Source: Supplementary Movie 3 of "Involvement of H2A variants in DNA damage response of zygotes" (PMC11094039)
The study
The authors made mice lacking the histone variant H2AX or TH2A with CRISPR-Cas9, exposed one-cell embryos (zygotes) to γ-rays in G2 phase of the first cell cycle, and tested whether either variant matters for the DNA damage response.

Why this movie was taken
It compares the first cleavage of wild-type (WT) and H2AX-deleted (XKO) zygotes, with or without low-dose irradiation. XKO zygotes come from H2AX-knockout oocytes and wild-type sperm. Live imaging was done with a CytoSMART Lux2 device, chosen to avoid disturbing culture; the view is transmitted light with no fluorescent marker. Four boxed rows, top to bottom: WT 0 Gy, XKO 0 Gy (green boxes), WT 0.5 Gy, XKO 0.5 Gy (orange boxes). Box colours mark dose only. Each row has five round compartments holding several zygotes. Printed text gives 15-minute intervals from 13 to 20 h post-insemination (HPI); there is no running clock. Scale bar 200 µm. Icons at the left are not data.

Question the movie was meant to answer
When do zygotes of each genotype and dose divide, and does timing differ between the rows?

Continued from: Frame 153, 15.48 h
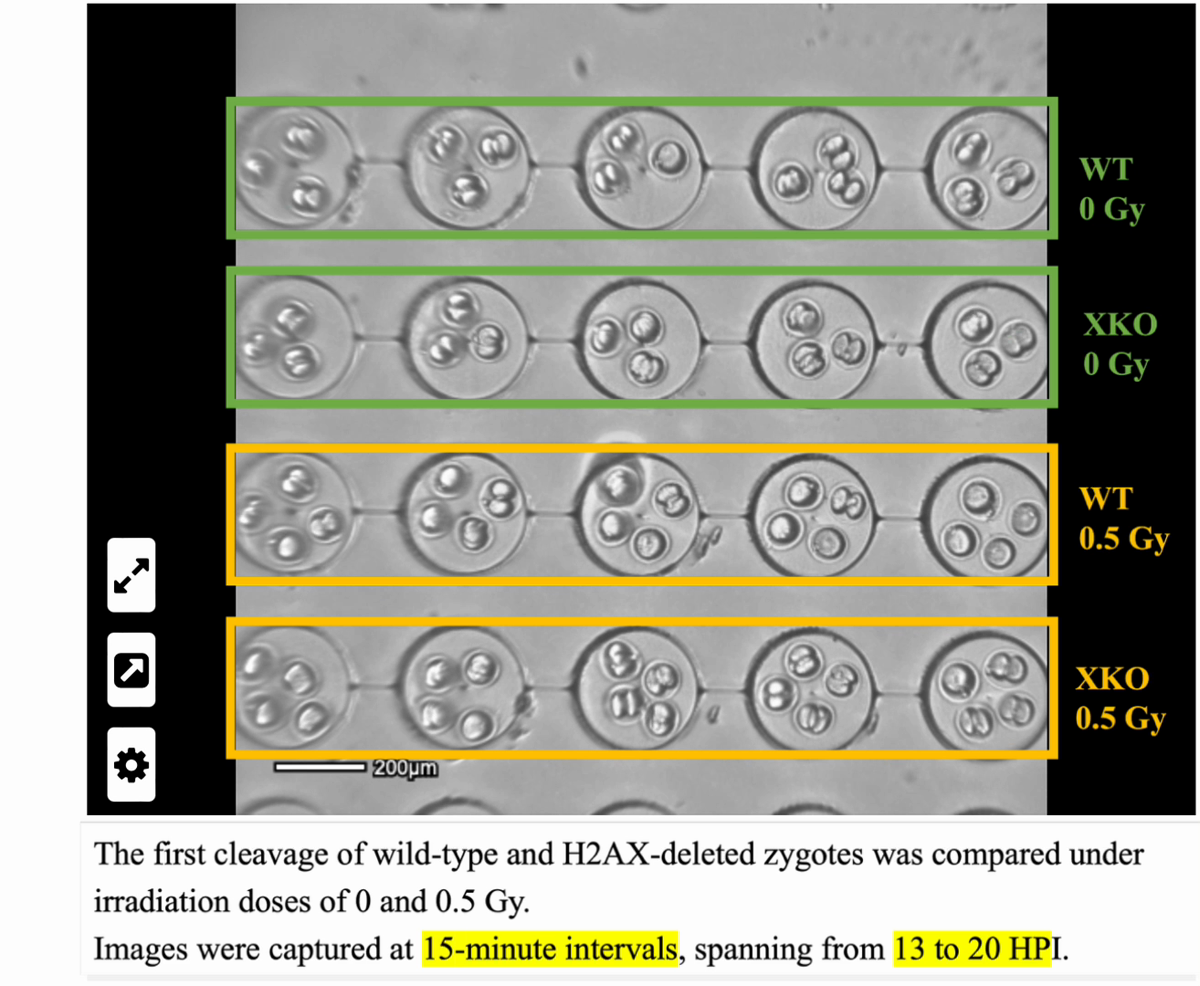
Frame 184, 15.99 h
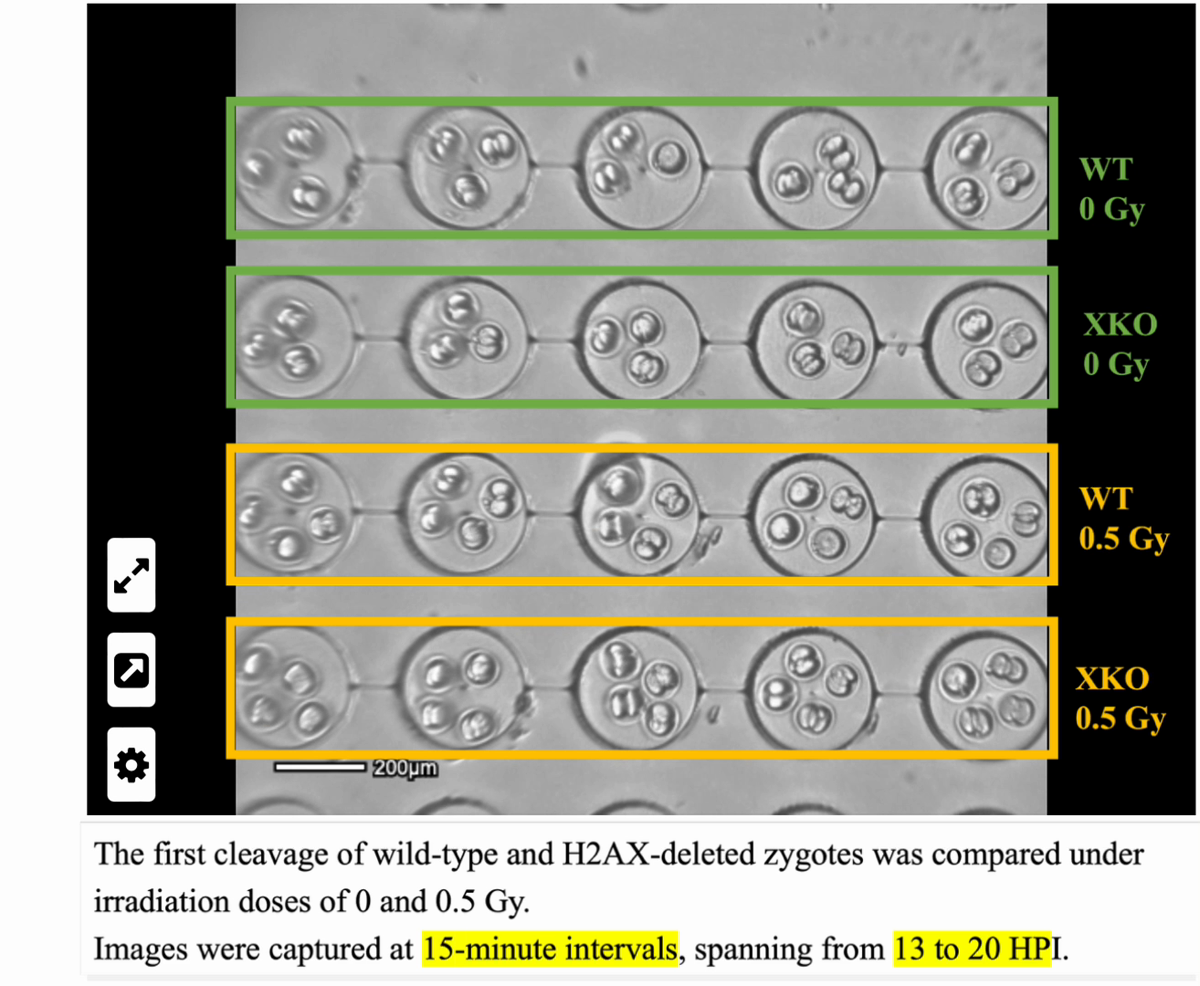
Irradiated WT zygotes are now cleaving in a wave of their own, as expected if their G2 hold is releasing. About seven more became cleft or two-lobed over two exposure steps. Roughly five appeared by 15.74 h, three of them in the last compartment, where none had divided; the two that had lengthened there at 15.48 h are among them, so that stretching probably was anaphase. Two more followed by 15.99 h, one of which had first lengthened. That makes roughly 14 of 20. The group passed half near 15.7 h, about 45 minutes after irradiated XKO did. Irradiated XKO added about two, for roughly 16.

These WT cells were therefore delayed rather than permanently arrested. Probably enough breaks were repaired, or checkpoint signalling decayed enough, for CDK1 to drive mitosis; because mitosis is long, its release must have come well before these furrows. The shift fits an H2AX-dependent delay, but a baseline offset between the egg batches could contribute, although the two unirradiated groups cleaved at similar times. One unirradiated WT zygote also remains round, so an uncleaved cell need not be held by damage.

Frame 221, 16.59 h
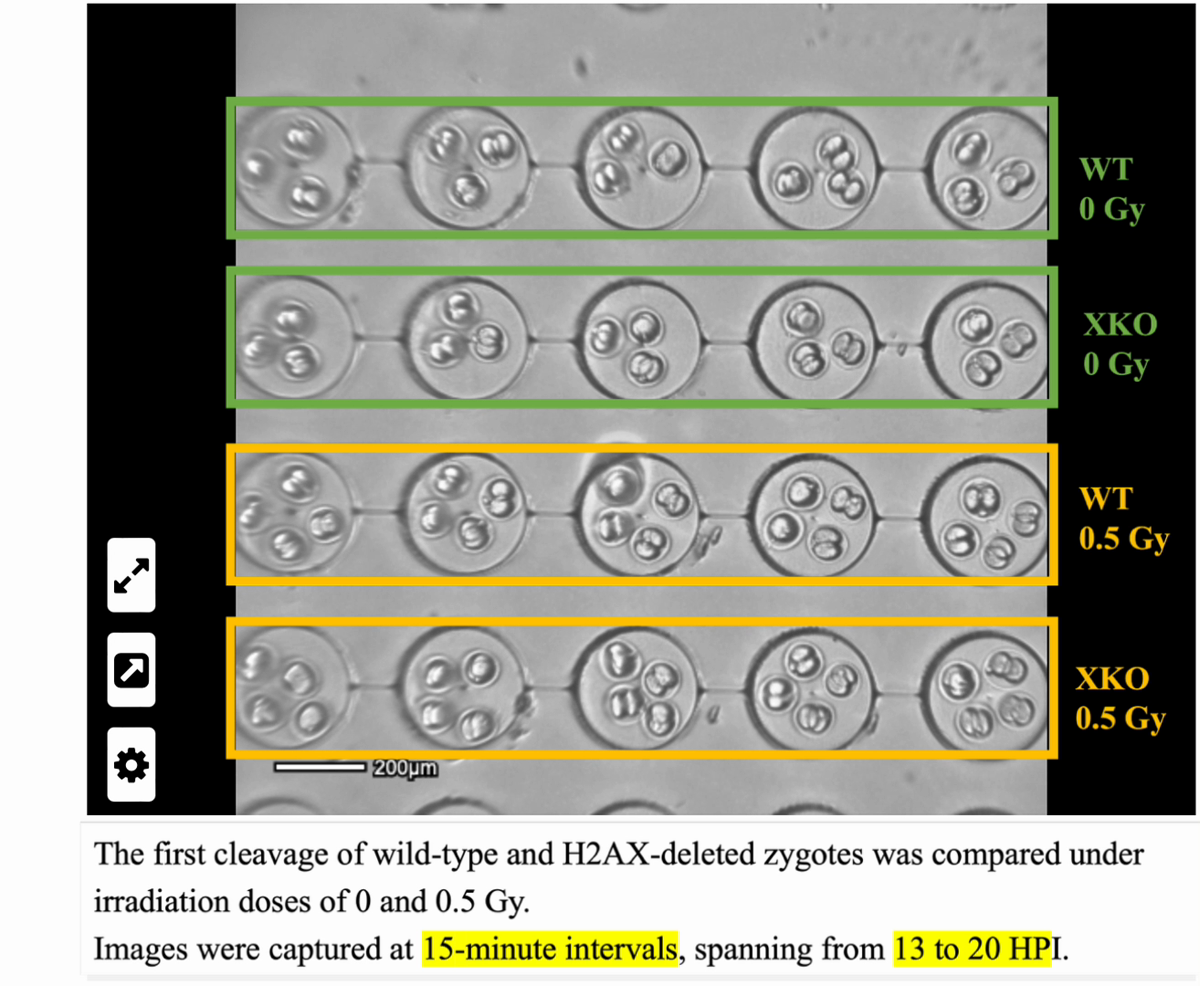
Three more irradiated WT zygotes have completed or nearly completed first cleavage, so the delayed cells are still leaving their hold, though in a smaller group than the earlier wave. No new WT furrow formed at about 16.23 h. By 16.49 h, one round zygote in each of the first, fourth and last compartments had become two-lobed, all within a single exposure step, bringing irradiated WT to roughly 17 of 20. Once CDK1 activity falls, their actomyosin rings therefore seem to close at about the normal pace, which suggests that the delay arises before cytokinesis.

In the same step, the round unirradiated WT zygote lost its circular outline and lengthened, probably in late anaphase or early furrowing. It was late rather than blocked, and without irradiation, so natural variation in fertilisation or cycle timing could explain some irradiated stragglers too.

Irradiated XKO also has late dividers. One in the last compartment changed abruptly from round to irregular near 16.23 h, probably cleaving, and one in the first compartment is now pinching in two by 16.49 h. H2AX loss thus does not make every irradiated cell prompt. WT is nonetheless narrowing the gap, which favours a timing difference over a lasting difference in the ability to divide.

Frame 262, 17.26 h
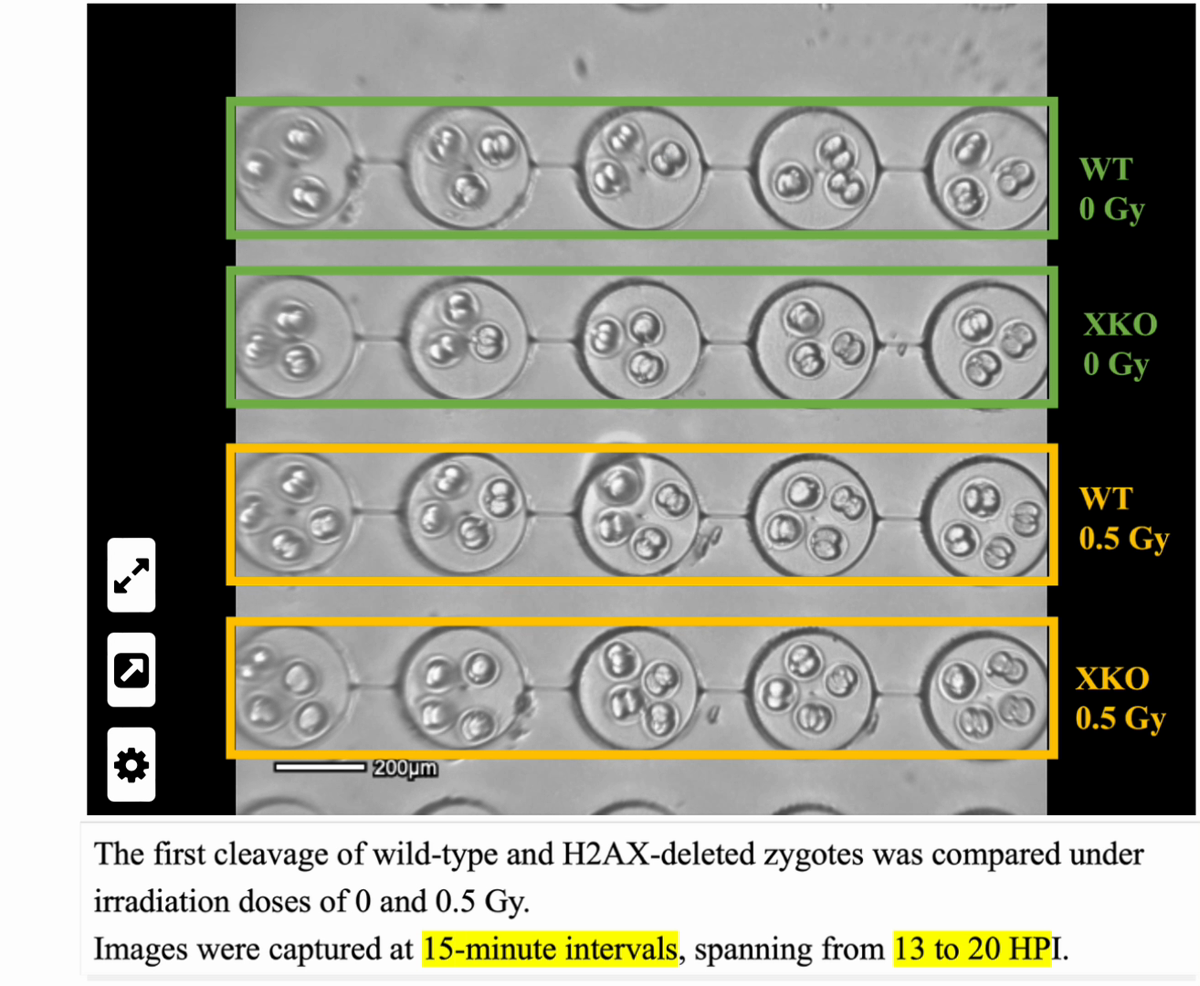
The last slow cells are finishing first cleavage, and the wave has nearly run out. The late unirradiated WT zygote that was lengthening at 16.59 h is two-lobed by 16.77 h, which supports reading that shape as late anaphase or early furrowing and means that every unirradiated zygote of both genotypes has now divided. One more irradiated WT zygote, round at 16.59 h in the fourth compartment, deformed by 16.77 h and is now cleft, bringing that group to roughly 18 of 20. A delayed cell can therefore still complete cytokinesis, probably having re-entered mitosis an hour or more earlier.

The irradiated XKO zygote that was pinching in the first compartment has separated into two lobes. Another there, not yet cleft, lost its squarish outline and rounded by about 17.01 h; mitotic rounding, a turn of the embryo or a change in focus could all explain this, and the image cannot separate them.

A round profile is no longer proof of a single cell. One unirradiated XKO embryo and one irradiated XKO embryo now look nearly circular although both had cleft near 14.7 to 15 h, so one blastomere probably now lies over the other. Only one or two zygotes in each irradiated group appear undivided.

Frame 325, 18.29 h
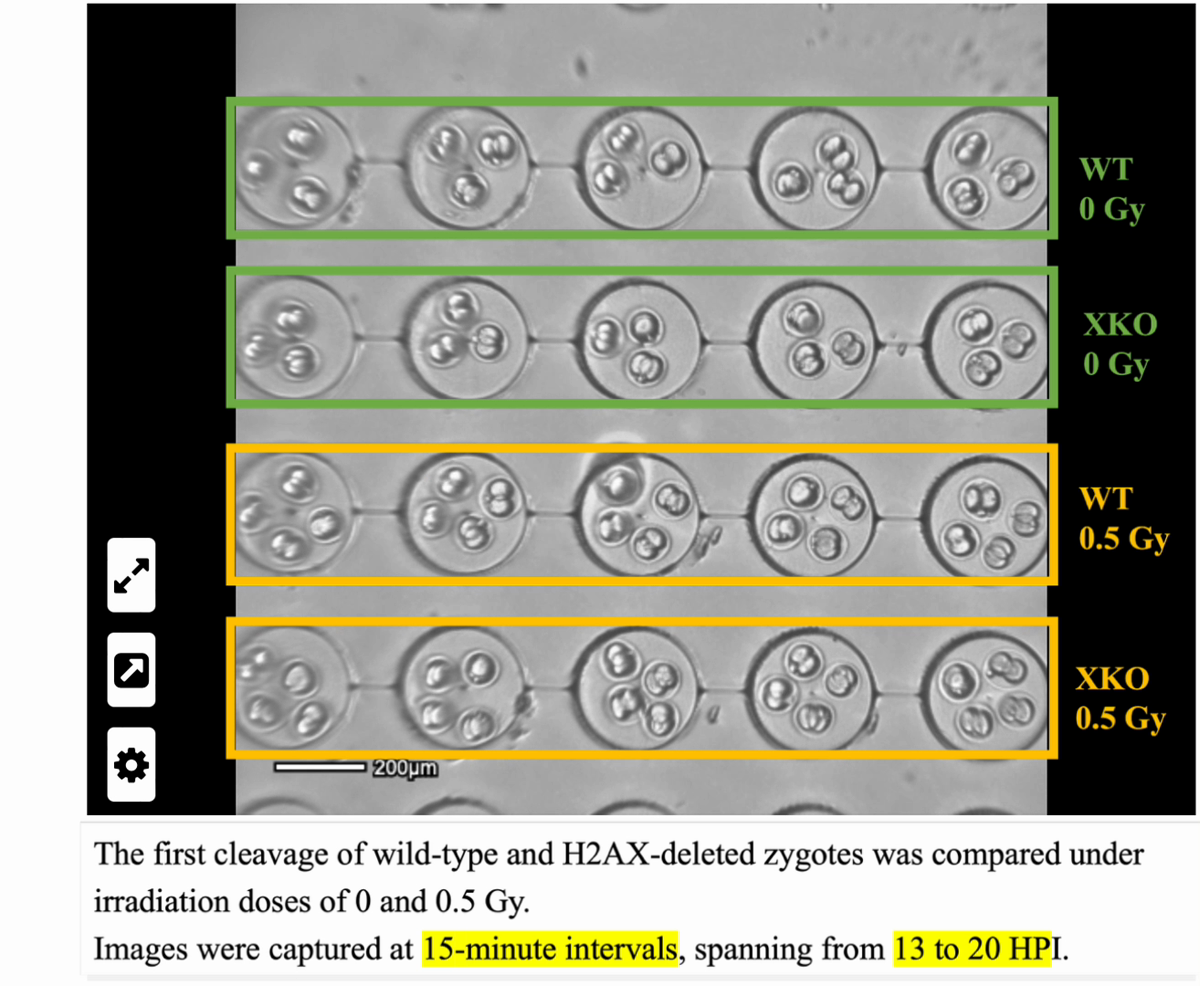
Cleavage has almost stopped, with one late exception: an irradiated zygote lacking maternal H2AX in the first compartment was still a single rounded cell at 17.44 h, then was two-lobed in the exposure beginning near 17.5 h and stayed so. That brings irradiated XKO to roughly 19 of 20. It is a neighbour of the cell that rounded near 17.01 h, which remains without a clear cleft.

So loss of maternal H2AX does not make every irradiated cell divide promptly. This straggler may have been held by H2AX-independent signalling, such as ATM or ATR acting through CHK1 or CHK2, or simply have been a slow zygote, since one unirradiated WT cell was also late. In mouse zygotes carrying oxidised sperm DNA, G2/M arrest came with active ATM and CHK1 (PMC3769350).

No clear new furrow formed in the other groups, and one irradiated WT zygote in the fourth compartment is still round. In the same compartment, an embryo that became two-lobed at 16.49 h has lost its visible cleft since about 17.5 h. One blastomere may have turned over the other, as seems to have happened in two XKO embryos, or cytokinesis may have failed and the halves rejoined; the view cannot separate these. Other blastomeres stay paired, as expected because the two-cell stage in mouse lasts most of a day.

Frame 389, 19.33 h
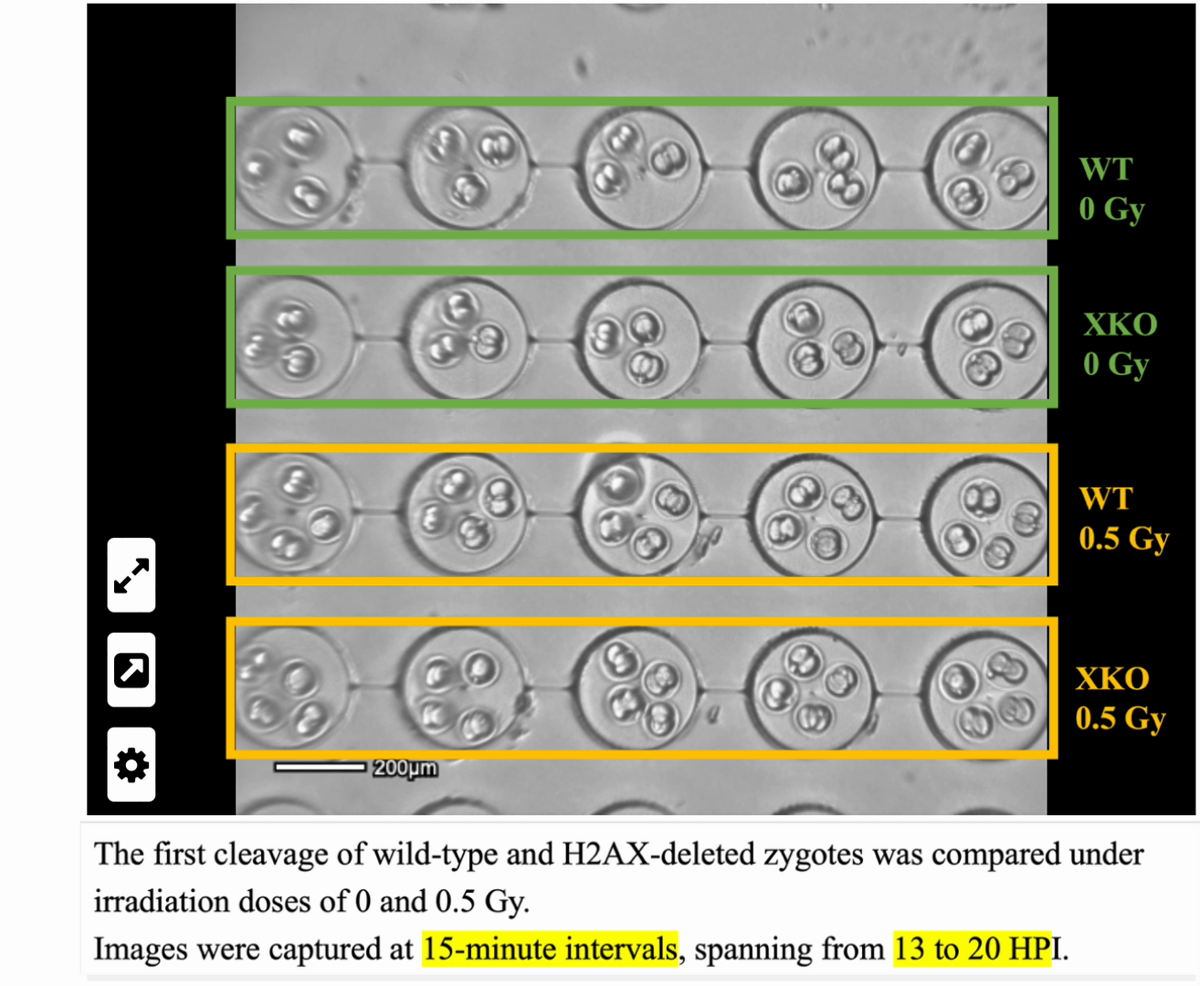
One last irradiated WT zygote has now divided. The cell in the fourth compartment that was still round at 18.29 h was clearly cleft by about 18.56 h, within one exposure step, and its two blastomeres have since become more distinct. It furrowed nearly five hours after the first controls began to change shape, yet at the usual pace, so its lateness probably arose before cytokinesis, in G2 or early mitosis. Irradiated WT thus reaches roughly 19 of 20, with one zygote beside a bubble too obscured to judge, and irradiated XKO also stands near 19.

The remaining irradiated XKO zygote, in the first compartment, changed its outline between about 18.56 and 18.83 h but lies out of focus; turning, a late division or fragmentation could each do this. No other group shows a new furrow, and small turns of existing pairs are not divisions.

Blastomeres are probably moving through their long second cycle, which includes major zygotic genome activation, without outward change. The similar endpoints favour H2AX affecting when irradiated cells divide more than whether they can. Completed cleavage does not show that DNA was repaired: cells lacking H2AX may have carried breaks into the two-cell stage.

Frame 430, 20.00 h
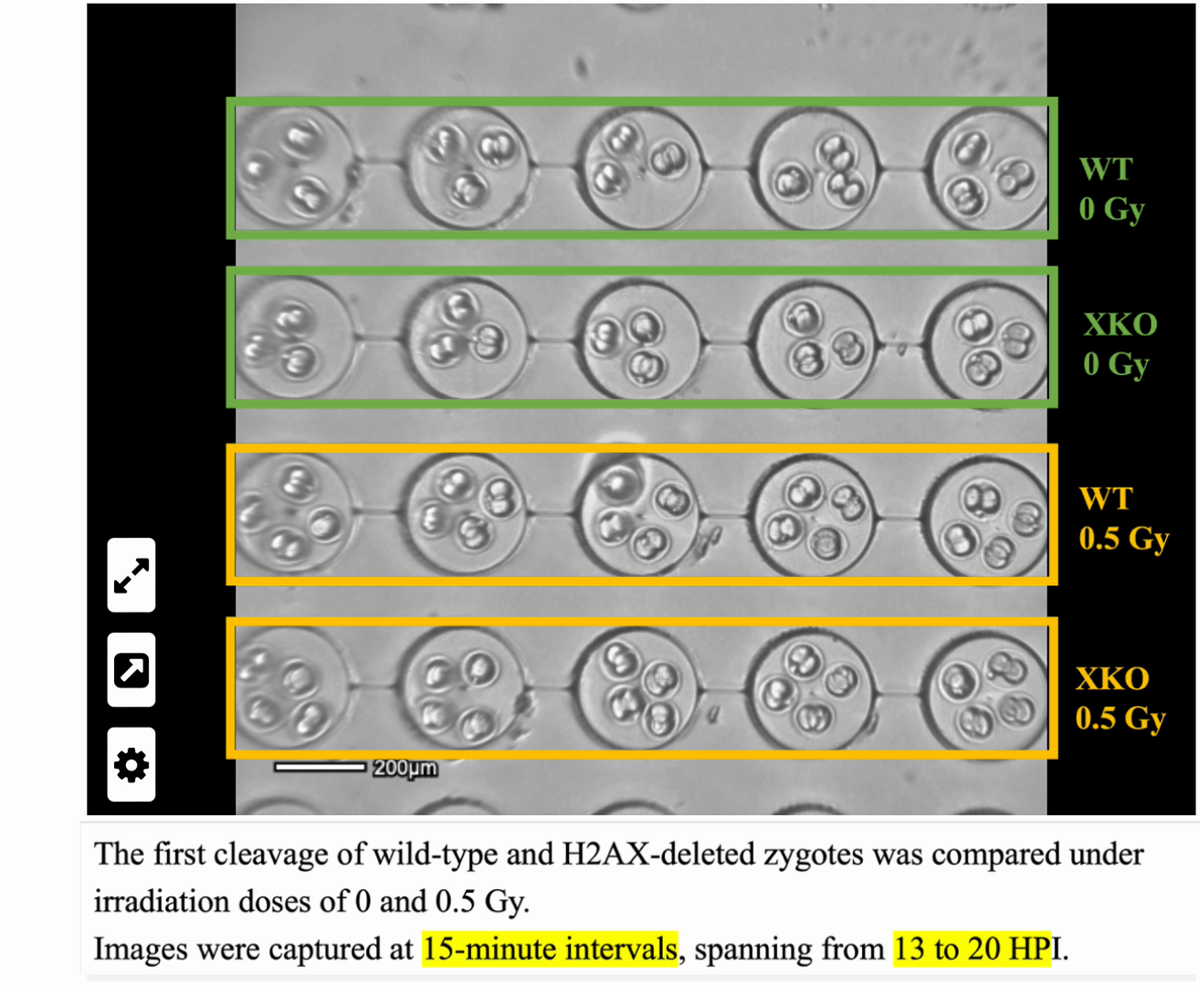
First cleavage is over: no zygote of any genotype or dose visibly forms a clear new furrow in these last 40 minutes, and the two-cell embryos keep their paired blastomeres. Those blastomeres are probably in their long second interphase, which this view cannot stage. The late irradiated WT zygote in the fourth compartment remains plainly two-celled.

Two irradiated cells stay undecided. One WT zygote beside a bubble is obscured, and one poorly focused XKO zygote in the first compartment now shows overlapping curved outlines, which could be two blastomeres or fragments. The other embryos with round profiles, including one unirradiated XKO and one irradiated WT, had cleft earlier, so most likely one blastomere hides the other, although rejoining after failed cytokinesis cannot be excluded.

Taken together, irradiated WT reached half cleaved about 45 minutes after irradiated XKO and about an hour after its own control, then ended at a similar level, near 19 of 20. Irradiated XKO itself ran about half an hour behind unirradiated XKO. That fits maternal H2AX prolonging a transient G2 delay after low-dose damage, with a shorter delay remaining without it, although small numbers and batch timing limit the claim, and the movie does not show whether breaks were repaired.

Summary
The mouse zygote replicates its DNA, passes through G2 and enters mitosis when cyclin B-CDK1 is activated. In other cells, H2AX phosphorylated beside breaks amplifies the ATM-family signalling that holds CDK1 back, which matters most at low doses (PMC2924841). At 13 HPI, every zygote appeared to be a single cell. One unirradiated WT and one unirradiated XKO zygote began to change shape near 13.7 h, and both groups cleaved mainly between 14 and 15.5 h, so cleavage does not require maternal H2AX. Irradiated XKO zygotes followed from about 14.45 h, and roughly 11 of 20 had cleaved by 14.96 h. Only two irradiated WT zygotes had divided by then; the group reached about seven by 15.48 h, 14 by 15.99 h and 17 by 16.49 h. The last clear divisions were one irradiated XKO zygote near 17.5 h and one irradiated WT near 18.56 h. All 30 unirradiated zygotes cleaved, as did about 19 of 20 in each irradiated group. The late WT divisions show delay rather than general arrest. Probably H2AX-dependent signalling prolonged G2 until repair or fading signalling let CDK1 act.

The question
Timing does differ. Half of the unirradiated zygotes had cleaved by about 14.7 h in WT and 14.5 h in XKO, with no clear genotype difference. After 0.5 Gy, the halfway point moved to about 15.0 h in XKO and 15.7 h in WT: roughly half an hour later than the control without maternal H2AX, and an hour later with it. The frames at 14.71, 14.96, 15.48 and 15.99 h show the separation; those at 17.26 and 20.00 h show the similar endpoints. The movie answers the timing question in direction and approximate size, but sampling every 15 minutes, poor focus in some compartments and small groups limit precision. It shows neither G2 nor H2AX signalling directly.

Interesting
Delayed irradiated WT zygotes furrow at a normal pace: three went from round to two-lobed within one 15-minute step near 16.49 h, and another did so near 18.56 h. The delay therefore probably arises before cytokinesis (moderately sure). Chromatin and tubulin reporters, imaged every few minutes, would separate G2 from mitotic delay.

Irradiated WT zygotes divided over nearly four hours, from about 14.7 to 18.6 h. Cells may differ in break number or in how far through G2 they were when irradiated (the spread is fairly sure, the cause a guess). Timing pronuclear envelope breakdown in closely synchronised zygotes, then counting breaks by a marker that needs no H2AX, such as a direct DNA-end assay, would test this.

Irradiated XKO zygotes also ran later than unirradiated XKO and had stragglers to 17.5 h. A weaker, H2AX-independent checkpoint could hold them, as ATM-CHK1 activity accompanies G2/M arrest in zygotes with oxidised sperm DNA (PMC3769350), or H2AX made from the sperm genome could contribute a little (low confidence). ATM, CHK1 or WEE1 inhibitors, with micronucleus counts, could distinguish these.

A few embryos that had clearly cleft later looked round, including one unirradiated XKO. Most likely one blastomere came to lie over the other, but rejoining after failed cytokinesis is possible; a membrane marker imaged in depth would tell.

